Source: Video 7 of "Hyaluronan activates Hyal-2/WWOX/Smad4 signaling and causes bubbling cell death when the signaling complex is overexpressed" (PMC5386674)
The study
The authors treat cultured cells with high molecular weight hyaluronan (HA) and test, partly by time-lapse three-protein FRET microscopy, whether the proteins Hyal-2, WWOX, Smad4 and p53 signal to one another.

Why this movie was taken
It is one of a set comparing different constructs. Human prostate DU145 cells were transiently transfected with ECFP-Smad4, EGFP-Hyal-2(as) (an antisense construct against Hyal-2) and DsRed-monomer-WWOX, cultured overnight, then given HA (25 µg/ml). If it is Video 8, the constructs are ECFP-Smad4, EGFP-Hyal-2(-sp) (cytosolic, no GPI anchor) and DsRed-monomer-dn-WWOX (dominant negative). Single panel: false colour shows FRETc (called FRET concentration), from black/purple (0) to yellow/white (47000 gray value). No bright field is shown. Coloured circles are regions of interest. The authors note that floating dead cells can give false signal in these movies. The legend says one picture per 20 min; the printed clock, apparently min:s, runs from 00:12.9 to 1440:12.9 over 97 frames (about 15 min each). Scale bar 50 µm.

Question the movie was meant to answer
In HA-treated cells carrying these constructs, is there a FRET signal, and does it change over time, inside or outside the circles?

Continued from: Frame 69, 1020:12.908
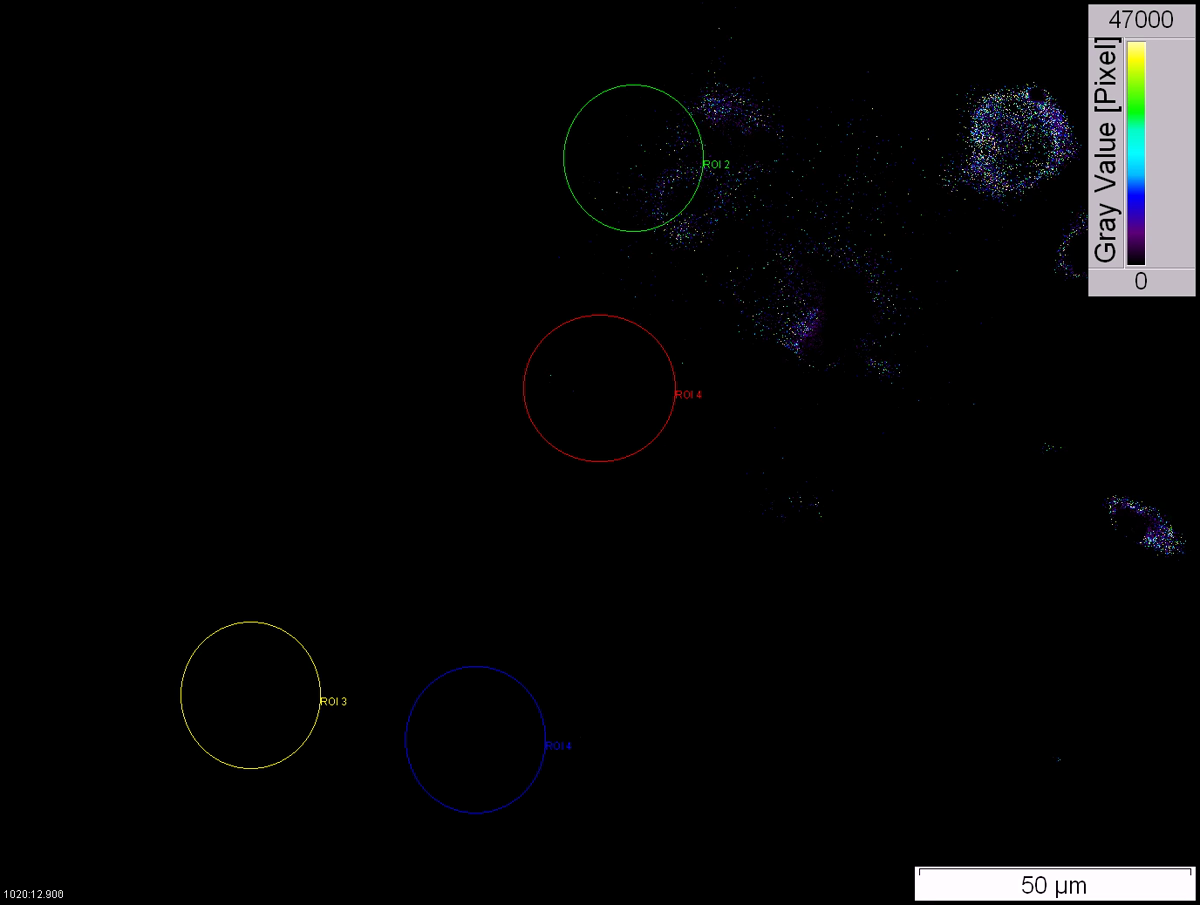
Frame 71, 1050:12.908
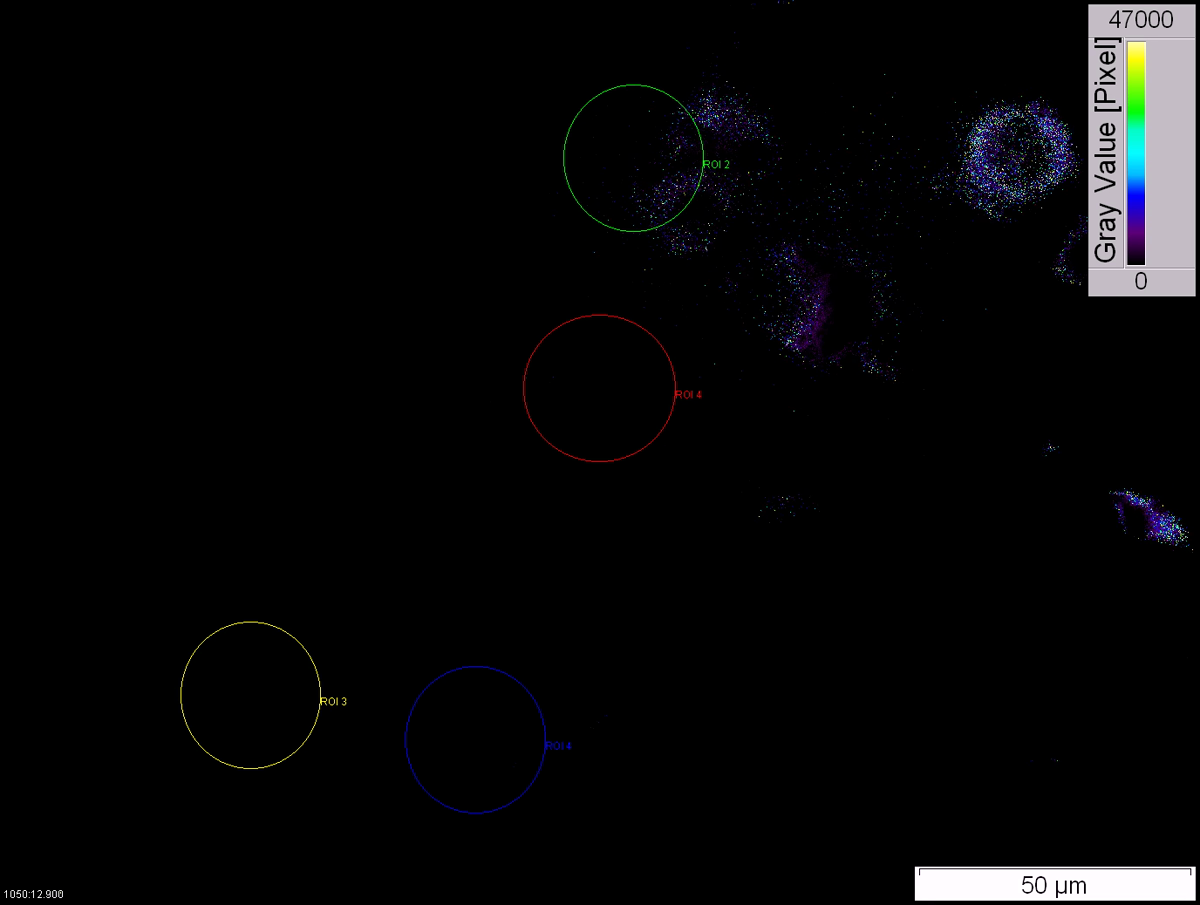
The central cell appears to be packing tagged proteins into cytoplasm beside its dark, probably nuclear gap. Its low-value FRETc crescent lengthens over both 15-minute steps to about 15 µm along the side facing ROI 2, while scattered signal farther out on that side thins. Cytoplasm drawn in toward a nucleus would fit, as would a tilt or slow refocusing. This regrowth shows that the crescent's recent shrinkage was temporary. The gap itself stays dark, so nuclear Smad4/WWOX delivery remains unsupported.

The elongated cell keeps its stretched shape after the slip, moving only 1–2 µm, and its far end becomes denser. This favours a cell that has regained its grip, with thicker cytoplasm or closer tags there.

The rounded cell dims midway and recovers as an evenly distributed ring, shifted 2–3 µm toward the elongated cell, its centre still speckled.

ROI 2 gains signal along its inner edge mainly at the end, and part of that is the neighbouring curved edge crossing the border. The other regions contain no cell-sized signal. Cells brighten together at the end, so detection or focus is again likelier than a new HA response.

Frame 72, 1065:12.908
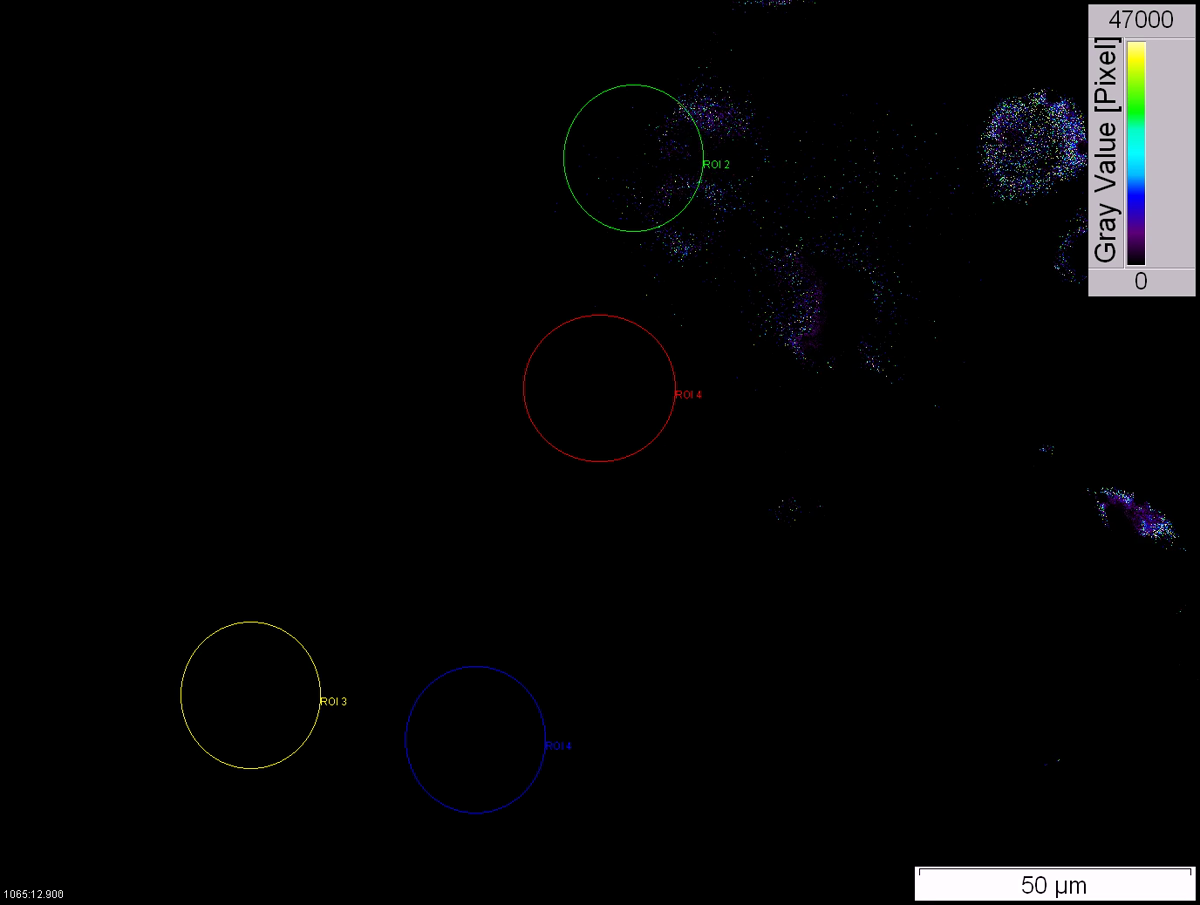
The rounded cell moves about 3 µm away from its neighbours in this 15-minute step. It draws in the loose fringe on the side it leaves, and tagged proteins crowd toward its far edge. Scattered FRETc replaces its clearer ring centre. The whole cell probably rolled or shifted, bringing thick cytoplasm over the former gap, which explains the filling better than nuclear Smad4/WWOX delivery. The colour key now covers part of its far edge, so its full width cannot be judged.

The elongated cell extends its near end 3–4 µm back toward the central cell while its far end pulls in 1–2 µm and becomes less dense. This reversible stretching supports a live, attached cell, although drifting is not excluded.

The central cell's crescent narrows and fades, so my cytoplasmic packing reading was premature; focus or tilt is likelier. ROI 2's inner-edge gain also disperses, with signal now looser around a dim area across the circle's border. This fall is again shared between cells. The other regions stay empty. A thin sliver of signal appears at the field's edge near ROI 2.

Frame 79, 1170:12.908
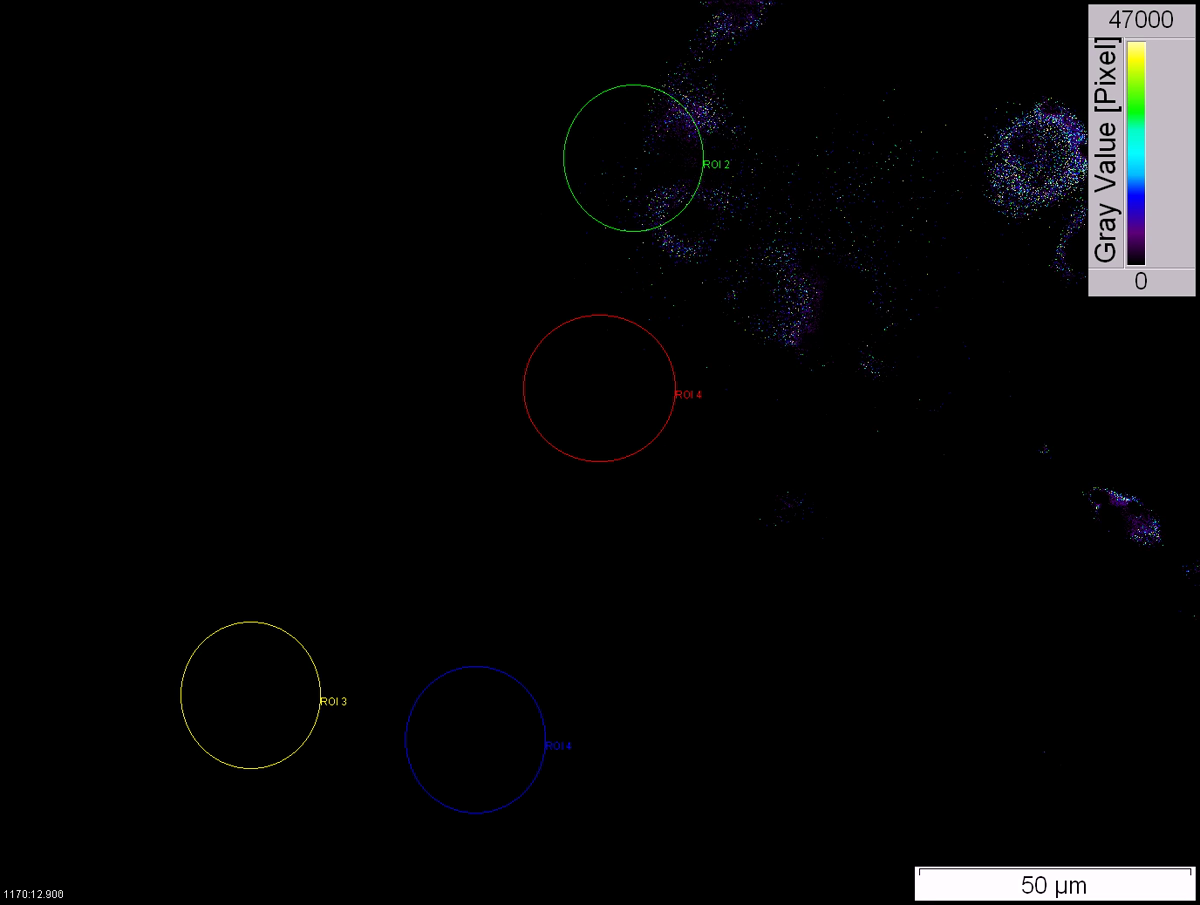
A neighbouring cell is probably moving in next to ROI 2, or sending an extension there. The sliver of FRETc at the field's edge grows into a block reaching roughly 8 µm in within about 45 minutes, then advances little farther, while a speckled strand from it meets the curved edge beside ROI 2. This supports the general possibility of cells arriving from outside, though contact is unproven. The curved edge itself shifts about 4 µm into the circle, so a rise measured in ROI 2 would again partly be migration.

The elongated cell pulls its far end in about 2–3 µm and its body thins around a widening dark gap, probably through weaker grip or lost cytoplasmic thickness. The rounded cell's gap reopens off-centre, so its recent filling was transient, as a roll or focus shift predicts.

The central cell's crescent dims and recovers around its dark gap. The other regions stay empty, giving no sign of nuclear delivery. ROI 2 now holds parts of two cells, so its signal no longer reports one cell's response to HA.

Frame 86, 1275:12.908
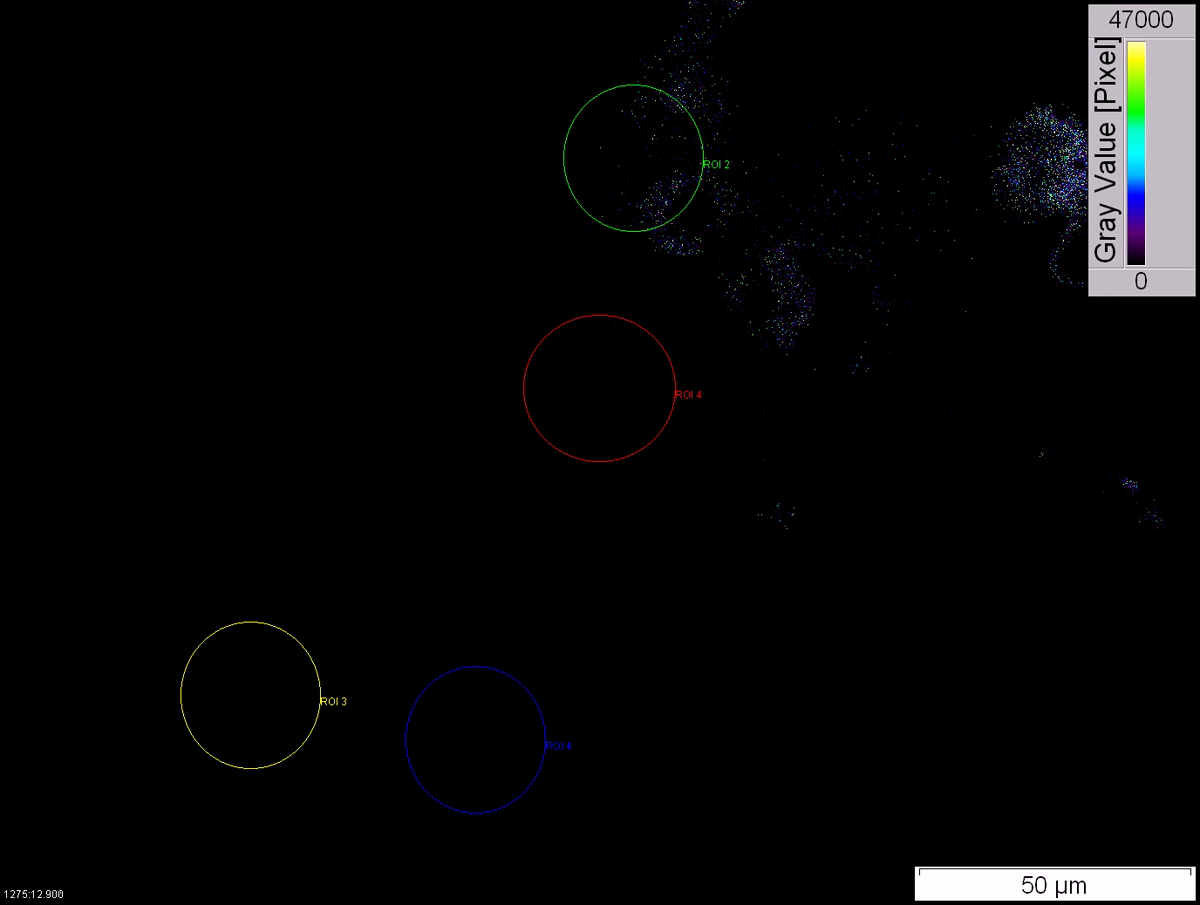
The elongated cell is losing most of its detectable FRETc. Its two dense ends stay recognisable for about 90 minutes but shrink almost from the start, with roughly half the signal gone within an hour through repeated dips. The last half hour leaves two sparse clusters on either side of a dark middle. Other cells also lose low-value signal at the end, so focus or detection contributes, but the rounded cell stays strong, which makes a change in the elongated cell itself likely. It may have flattened, drifted out of the focal plane or lost tagged protein; falling expression or looser Smad4/Hyal-2/WWOX pairing could look the same. A small cluster in line with its far end moves in from the field's edge and then drops out, perhaps an extension of this cell or of a neighbour.

The rounded cell's clear gap fills with speckles as the cell shifts about 2 µm away from its neighbours. Its earlier fillings reversed, so tilting is likelier than nuclear delivery.

The cell at the field's edge advances no further and its signal thins, so sustained arrival now looks less likely. The curved edge draws back from ROI 2 and spreads out, lowering signal there through movement. The central gap stays dark and the other regions empty.

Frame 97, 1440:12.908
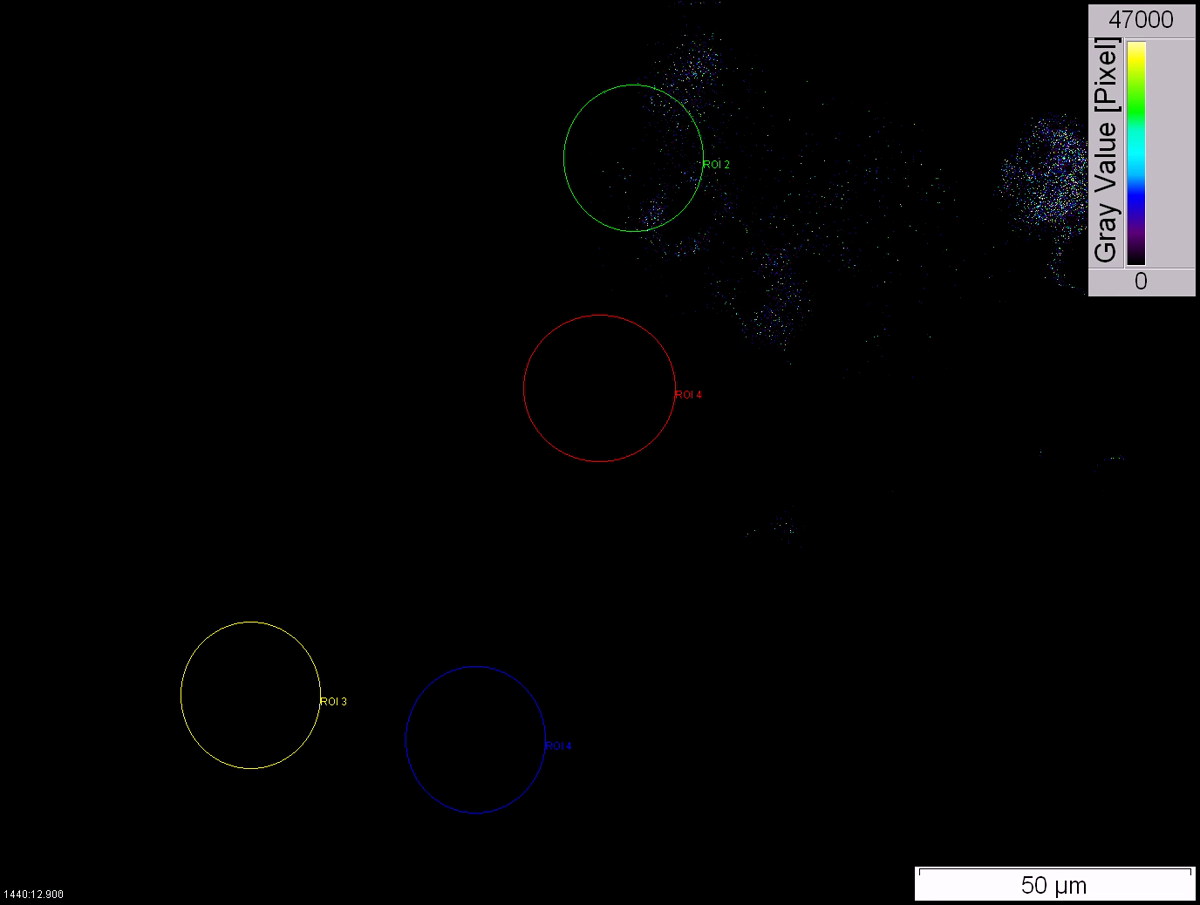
The elongated cell, once the brightest in the field, has almost dropped out of detectable FRETc. Its two end clusters thin over the first hour or so, then leave only scattered pixels that never recover, while the rounded cell stays strong. This makes a field-wide focus or detection change insufficient. Probably the cell flattened, left the focal plane, died or lost transiently expressed tags; looser Smad4/Hyal-2/WWOX pairing would look the same.

The curved strand below the rounded cell is probably the edge of another cell largely hidden by the colour key: the same open arc stood separate for hours before the rounded cell moved up against it. It therefore says nothing about the rounded cell's attachment. That cell's gap reopens off-centre, roughly 5 µm wide late on, then fills with speckles again, so tilting or moving cytoplasm remains likelier than nuclear delivery.

Beyond ROI 2, the diffuse patch gathers into a compact cluster as its strand to the field's edge thins, suggesting local retraction rather than continued arrival.

The central gap stays dim, ROI 2 weak and the other regions empty. After 24 hours, FRETc across the field has fallen by about a third from its long plateau but is still several-fold above the first hours. A rise and partial fall shared by all cells may reflect expression, focus or detection as well as HA, and cannot establish whether the constructs blocked the relay.

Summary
In the authors' model, HA binds surface Hyal-2, which recruits WWOX and then Smad4 for delivery to the nucleus; FRETc should rise when the three tags come within nanometres. Here the DU145 cells showed weak, patchy FRETc that differed between cells but shared one slow course. After an early loss it stayed low until about 4 hours, rose roughly sixfold by 8.5–11 hours, held a plateau until about 18 hours, and fell by about a third at the end. Shorter flickers were also shared between cells, which points to focus or detection. The brightest initial cell or group became a displaced ring within 15 min, faded by 180 min and refilled by 360 min. The elongated cell was the densest from about 510 to 705 min, slipped about 8 µm just before 1005 min, and had nearly vanished by 1440 min. The process beyond ROI 2 disappeared between 795 and 915 min. The rounded cell stayed strong, alternating between cap, ring and filled disc. Much signal surrounded probable nuclei, and no sustained nuclear accumulation appeared.

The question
Yes, weak FRETc exists and changes, but mainly outside the circles: compare 180, 510, 765, 1020 and 1440 min. Inside, only ROI 2 contains cell-sized signal. It rises about threefold or more from the first hour, but cells crossing its border confound it. The other three circles have at most isolated pixels and may contain untransfected cells or none.

The shared rise is not evidence of the relay by itself. The authors score both candidate movies as no signalling, and report that antisense Hyal-2 and dominant-negative WWOX block complex formation (PMC5864757). In their probable empty-tag movie (ECFP, EGFP and DsRed alone), weak speckles and arcs around dark gaps also appear within hours. In the functional-construct movie (Video 5), dense signal fills cells within 1–2 hours and persists. Display scales differ, so only pattern and timing can be compared. File order supports Video 7: the file before it is the bright-field merge of Video 5, as Video 6 should be. If so, an antisense insert should encode no tagged Hyal-2, and signal could not report the three-protein complex. Missing bright field, separate channels and a pre-HA baseline still limit the reading.

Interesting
1. FRETc repeatedly surrounds nucleus-sized gaps, as at 600, 765 and 1020 min. The tagged proteins may be retained in cytoplasm, or the cytoplasm may simply be thicker there; similar arcs with empty tags favour the second. I am moderately sure of the pattern but not of pairing. A live nuclear dye, separate channels, confocal sections and acceptor photobleaching would test this.

2. The elongated cell moves, slips, re-extends, then loses FRETc while the rounded cell stays strong. Detachment, death, flattening or loss of tags could each do this. The loss is clear; its cause is not. Bright field, a viability dye and an untethered volume marker, with and without HA, would separate them.

3. All detectable cells rise and partly fall together over 24 hours. Expression after transient transfection, slow focus change or HA itself could each set this course. The course is clear, its cause is not. The same constructs without HA, with total tag fluorescence recorded and focus locked, would tell.

